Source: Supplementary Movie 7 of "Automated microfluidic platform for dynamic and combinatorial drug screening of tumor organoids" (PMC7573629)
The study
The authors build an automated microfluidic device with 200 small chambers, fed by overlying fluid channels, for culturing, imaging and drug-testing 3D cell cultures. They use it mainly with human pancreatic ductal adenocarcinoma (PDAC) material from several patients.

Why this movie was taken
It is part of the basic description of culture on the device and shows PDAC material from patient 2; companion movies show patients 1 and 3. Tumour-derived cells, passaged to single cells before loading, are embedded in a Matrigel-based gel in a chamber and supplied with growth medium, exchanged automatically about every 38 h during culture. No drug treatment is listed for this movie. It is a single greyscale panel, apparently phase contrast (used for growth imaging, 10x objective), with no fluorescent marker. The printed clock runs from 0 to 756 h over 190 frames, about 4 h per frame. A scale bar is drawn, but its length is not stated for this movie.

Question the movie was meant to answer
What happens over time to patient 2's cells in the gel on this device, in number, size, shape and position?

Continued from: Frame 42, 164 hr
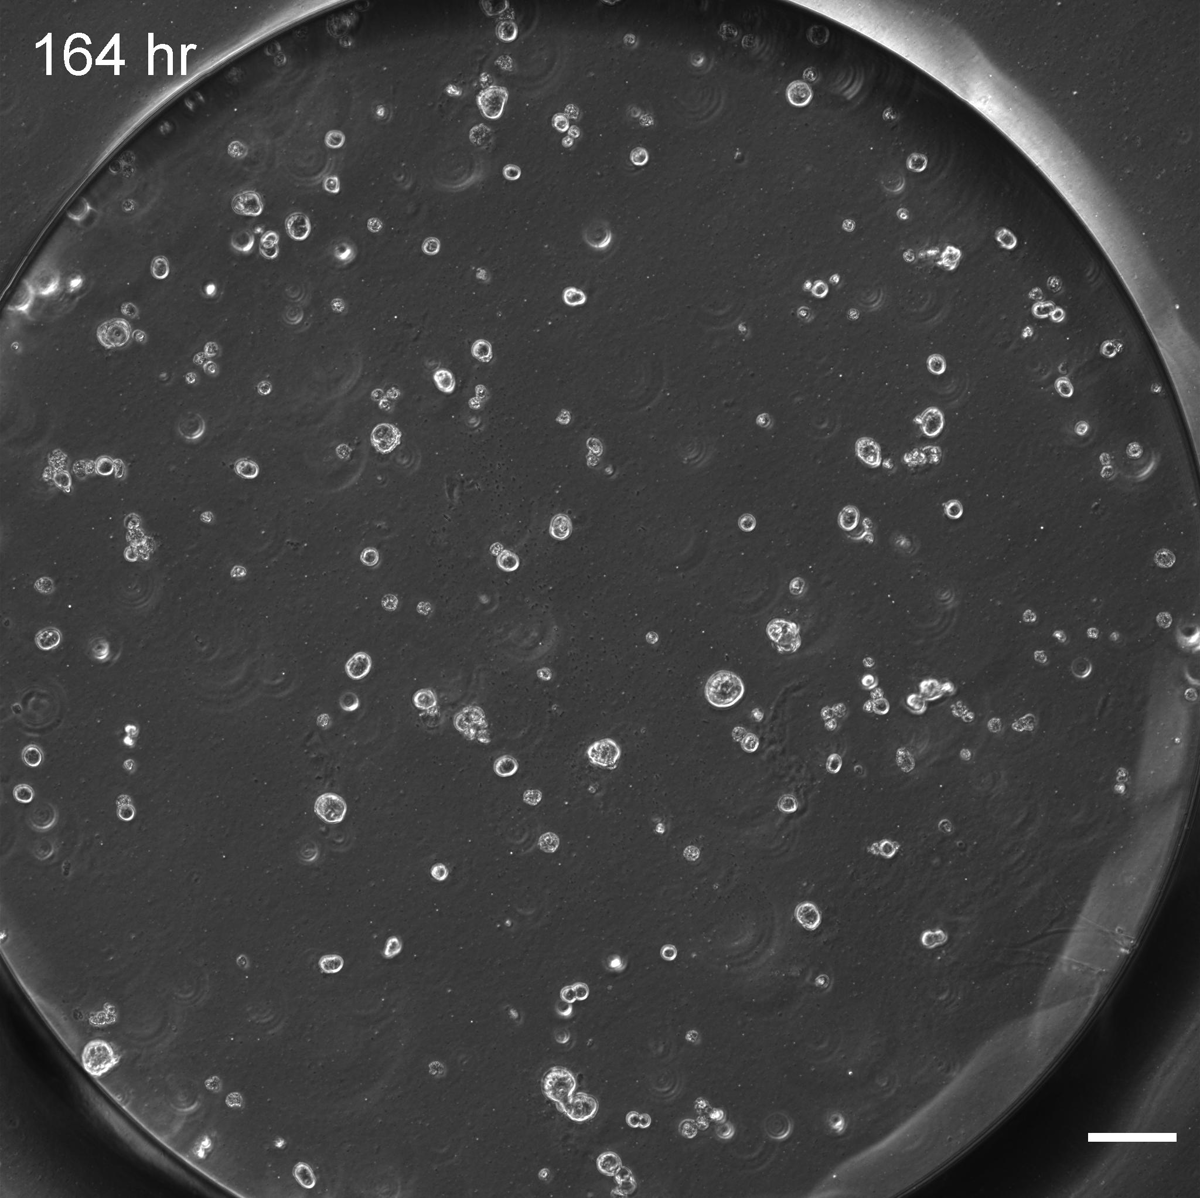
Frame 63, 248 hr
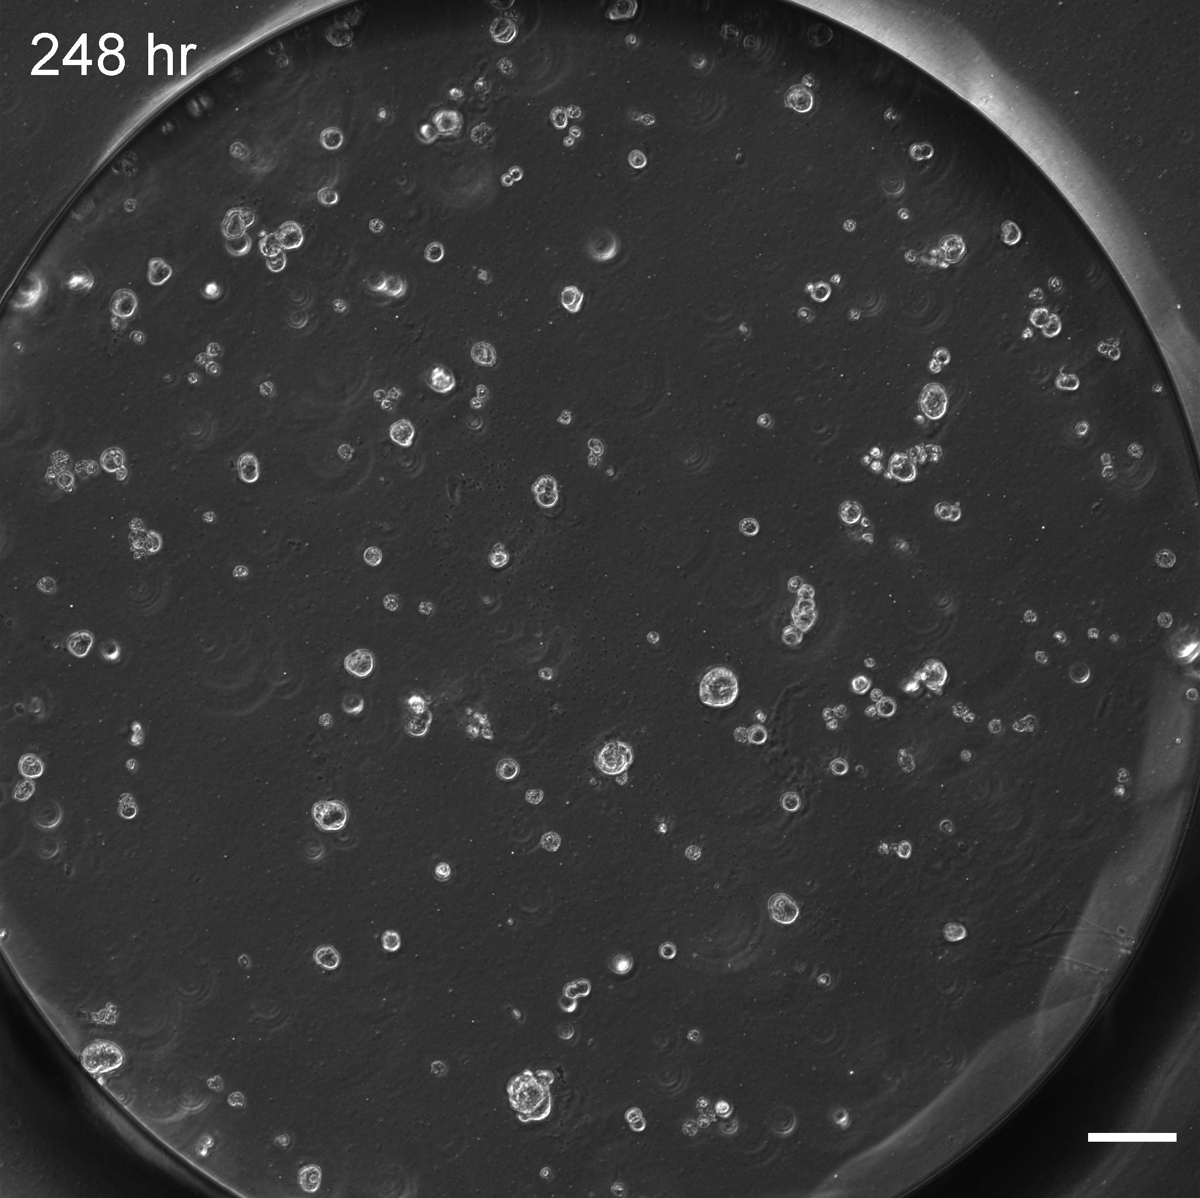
The motile carcinoma bodies are now remodelling into larger multicellular units, with fusion visibly contributing to their growth. Near the lower edge, the pair that touched around 124 h loses its cleft by about 192–208 h and rounds into one body, later with small surface bulges. Its cells probably extend shared junctions while cortical tension pulls the mass together, so fewer but larger bodies need not mean death.

Left of the central-lower body, a cohesive part leaves a granular clump around 176 h and joins a round neighbour by 192 h, leaving ragged remains behind; this strengthens the sorting idea.

Rounding is reversible: the largest body near the centre stretches at 192 h and re-rounds by 220 h, while the clump above it becomes a lobed chain by 248 h. Actomyosin contraction and changing adhesion probably drive both. Modest enlargement elsewhere may include proliferation, but most singles remain static, and textured interiors give no clear evidence of lumens.

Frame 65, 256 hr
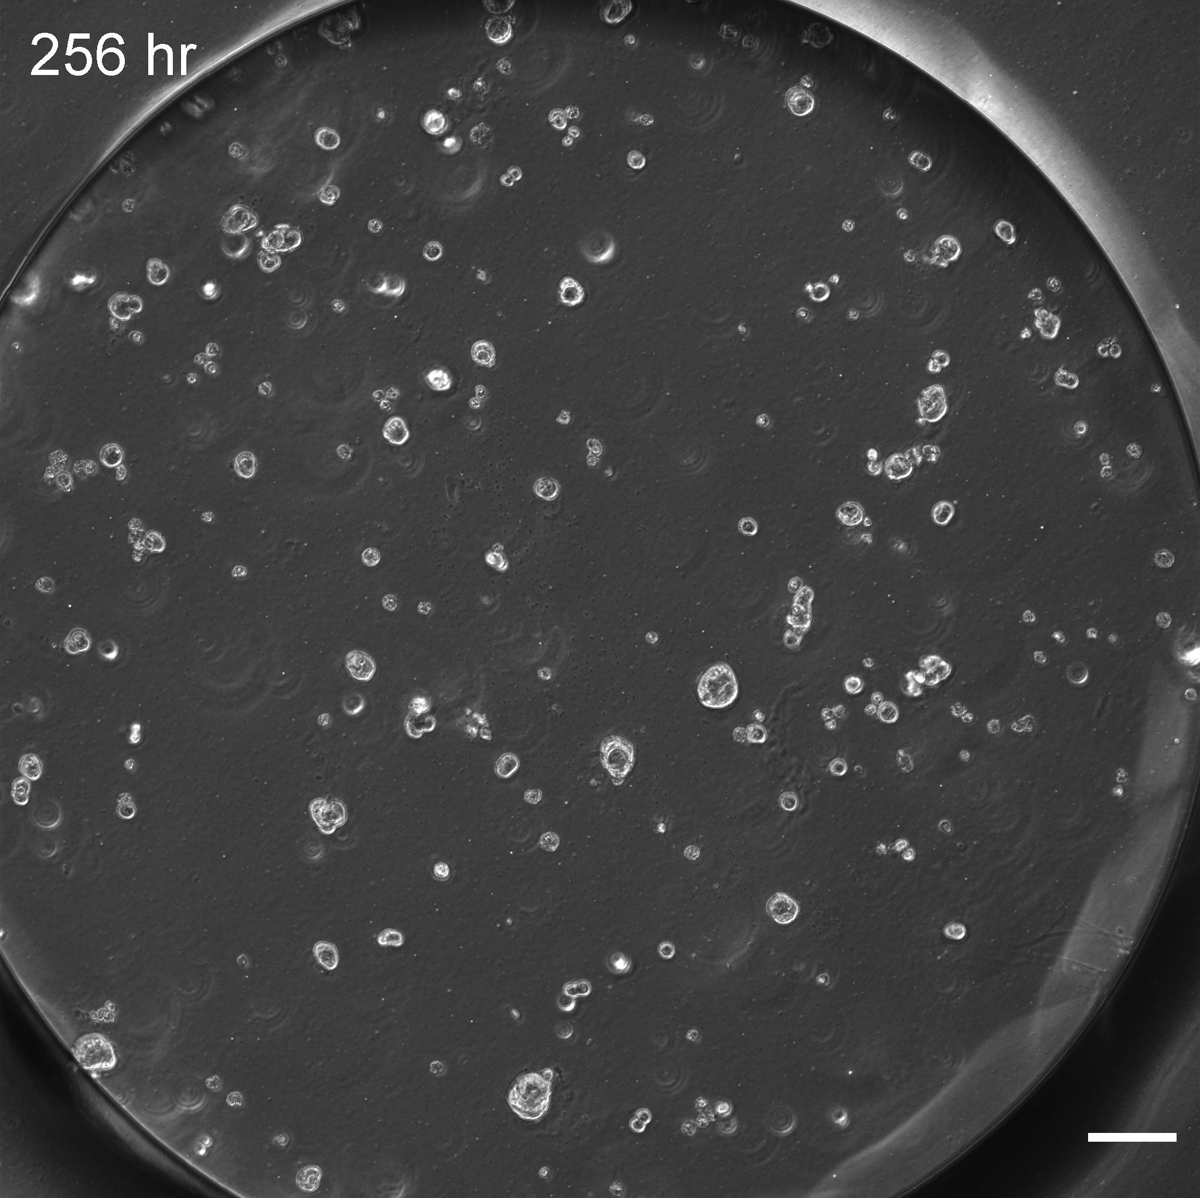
The cohesive carcinoma bodies are changing shape within 4–8 h, much faster than they enlarge, so remodelling rather than net growth dominates this interval. Near the upper-right wall, a body that is deeply cleft at 248 h closes by 252 h and bulges again by 256 h. It was a single round mass at 236–240 h, so this is one cohesive group pinching and relaxing rather than two bodies fusing. The large fused body near the lower edge absorbs or flattens most of its surface bulges, as expected if junctions and cortical tension are smoothing its outline again.

Other bodies do the reverse: a round one left of the lower centre becomes lobed, and the central-lower one becomes a teardrop with a clearer inner ring, which could be an early lumen or just overlapping cells. A small round body above the lower-left wall becomes a doublet by 252 h, then bean-shaped; division is possible, but so is a rotated, already multicellular body.

Small granular singles barely change, so the activity still belongs to a minority.

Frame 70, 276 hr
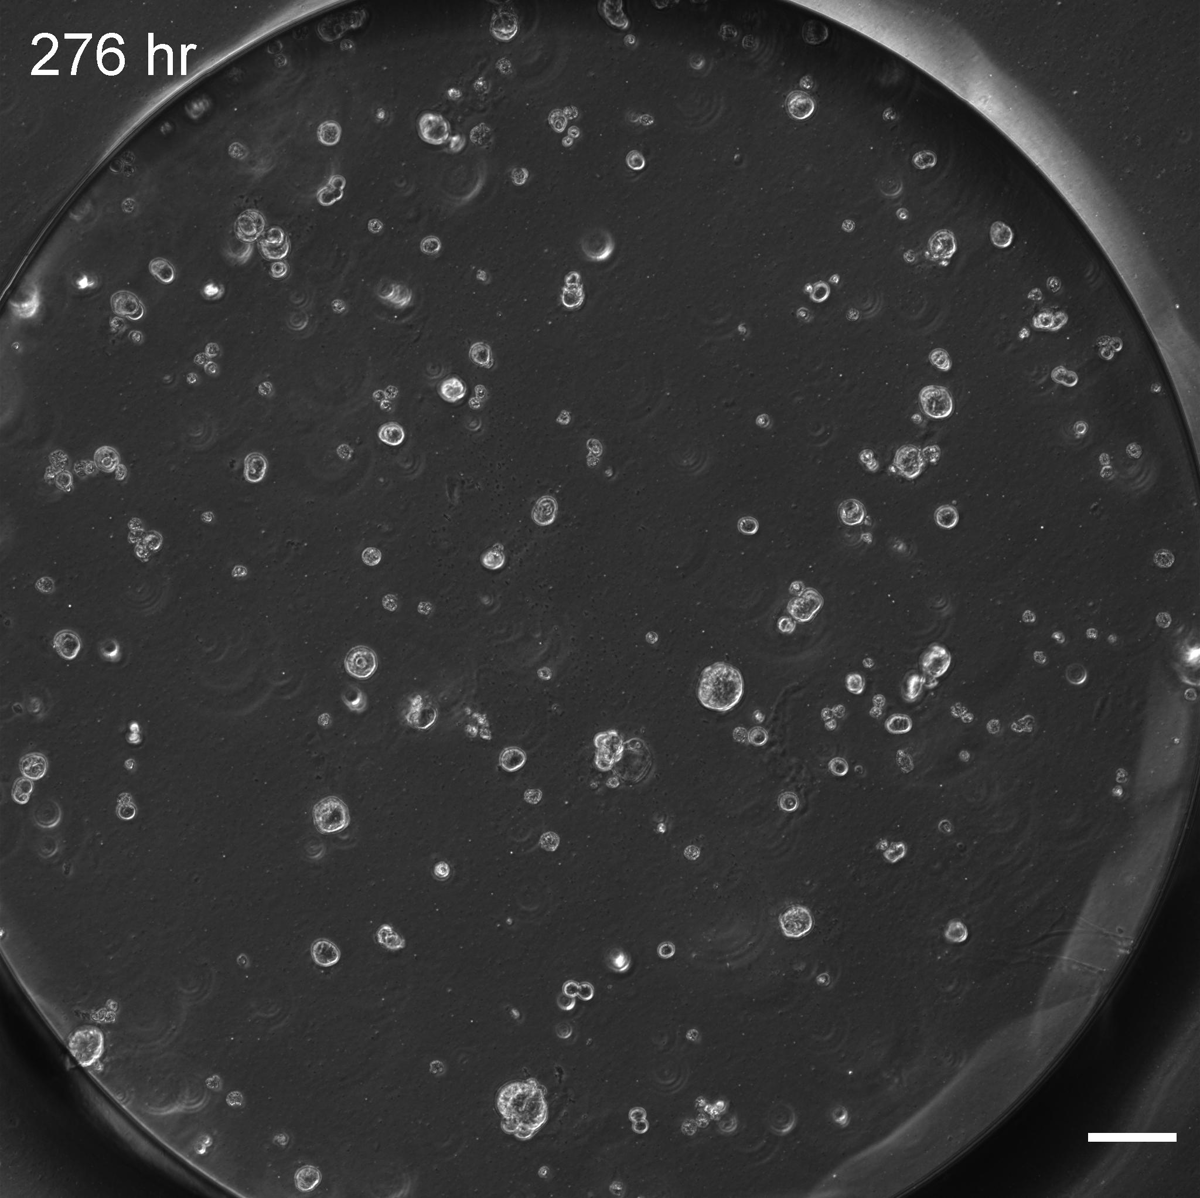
The cohesive carcinoma bodies keep reshaping, and one now breaks apart abruptly. The central-lower teardrop rounds up, lengthens by 272 h, then within 4 h becomes a compact, lobed cluster beside a pale granular ghost. Its surviving cells have probably contracted away from dead cells or released contents, leaving debris in the space they occupied. A ruptured lumen would look similar, but the inner ring seen at 256 h did not persist, so this does not establish one.

Elsewhere cohesion prevails: the chain above the largest central body shortens into a compact mass by about 268–272 h, with two small round bodies still at its edges, and the lobed body left of the lower centre rounds again. The large lower-edge body does the opposite, becoming knobbly from 264 h, so its earlier smoothing was temporary. Shifting junctional adhesion and cortical tension probably drive both. An upper-central body gains a small bud from 268 h, perhaps a division or extruded cell. Most small singles remain inert.

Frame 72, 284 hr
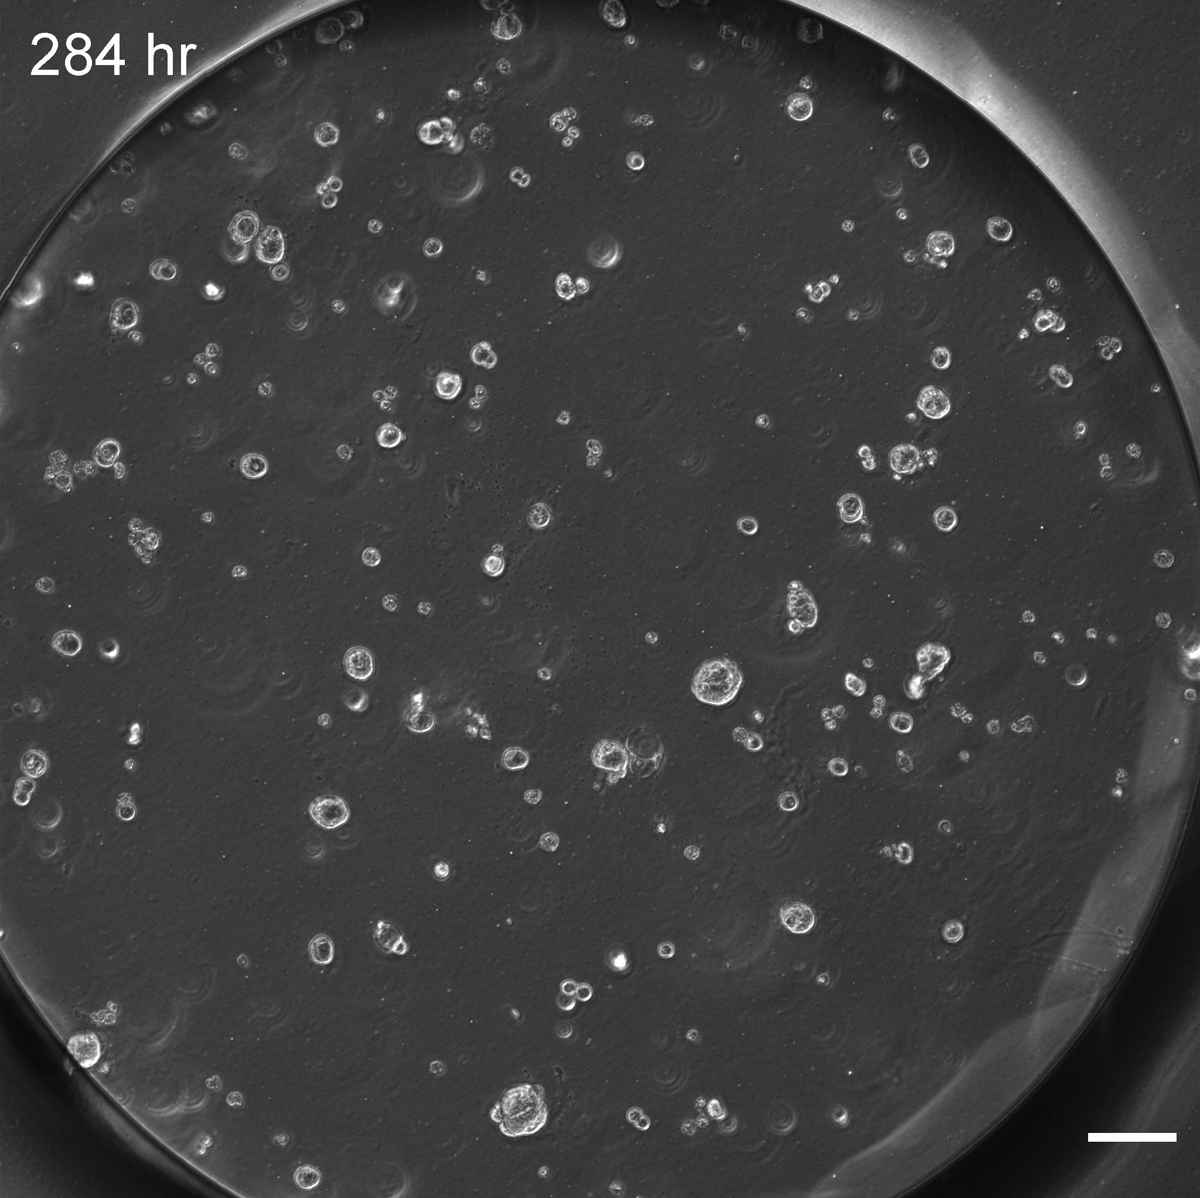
The carcinoma body that broke apart is reassembling, which shows that its surviving cells kept their adhesion and contractility. The lobed central-lower cluster closes into a compact round body by 280 h and stays that way at 284 h, with a few granular bits outside. Its pale neighbour does not rejoin: it clears into a thin-outlined, rounded shell, perhaps the gel pocket the larger body had filled or a swollen dead cell. This makes simple granular debris a less complete explanation, but still does not prove a ruptured lumen.

Fusion continues above the largest central body, where the compact mass draws its two satellites against it and lengthens. The largest body itself turns angular at 280 h and re-rounds by 284 h, so a transient contraction or protrusion probably relaxed within about 4 h. The knobbly lower-edge body smooths again, leaving a side bulge.

Near the lower left, a small body opens a clear gap between two bright ends by 284 h, probably a new fluid pocket. Near the upper edge, a small body becomes a doublet by 280–284 h, but it was already one at 248–260 h and re-rounded, so this is better read as pinching of a two-cell group than as a fresh division. Most granular singles stay inert.

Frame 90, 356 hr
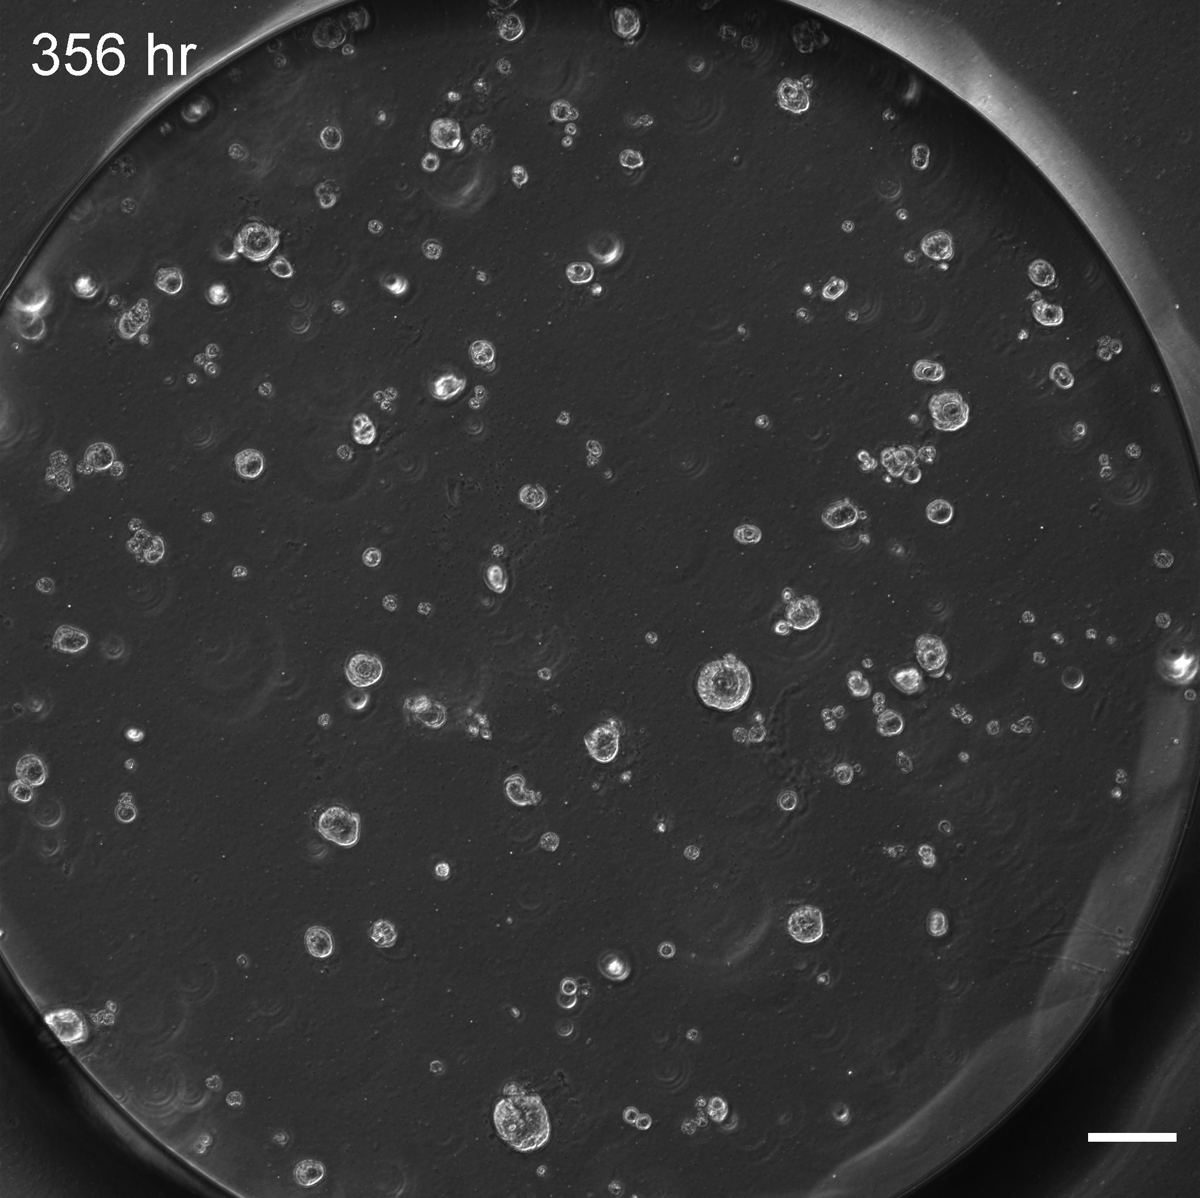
Some carcinoma bodies are forming internal spaces, and one of them bursts, while fusion and growth continue. The largest central body gains a clear inner ring by about 324–332 h, keeps a darker granular centre inside a thick wall through 356 h, and widens. Unlike the earlier rings, this one persists, making it the best stable lumen candidate so far; apical secretion or death of inner cells could open it, though a solid layered body is not excluded. Similar rings in an upper-right body come and go.

Near the lower left, the small spindle-shaped body inflates into a clear, thin-walled vesicle with bright cells set in its wall, widest at about 328–332 h. Between 332 and 336 h it collapses to a compact round body and leaves the empty outline of its former space in the gel. That fits rupture of a fluid-filled cavity whose cells survive and contract, rather than simple shedding of dying cells.

In the upper left, two touching bodies merge by about 332–344 h. The compact mass beside the upper-right wall instead breaks into lobes, and the chain above the inert singles separates into two bodies, so adhesion still competes with splitting. An isolated round body becomes a doublet by 320 h, by division or reversible pinching. Most granular singles remain inert.

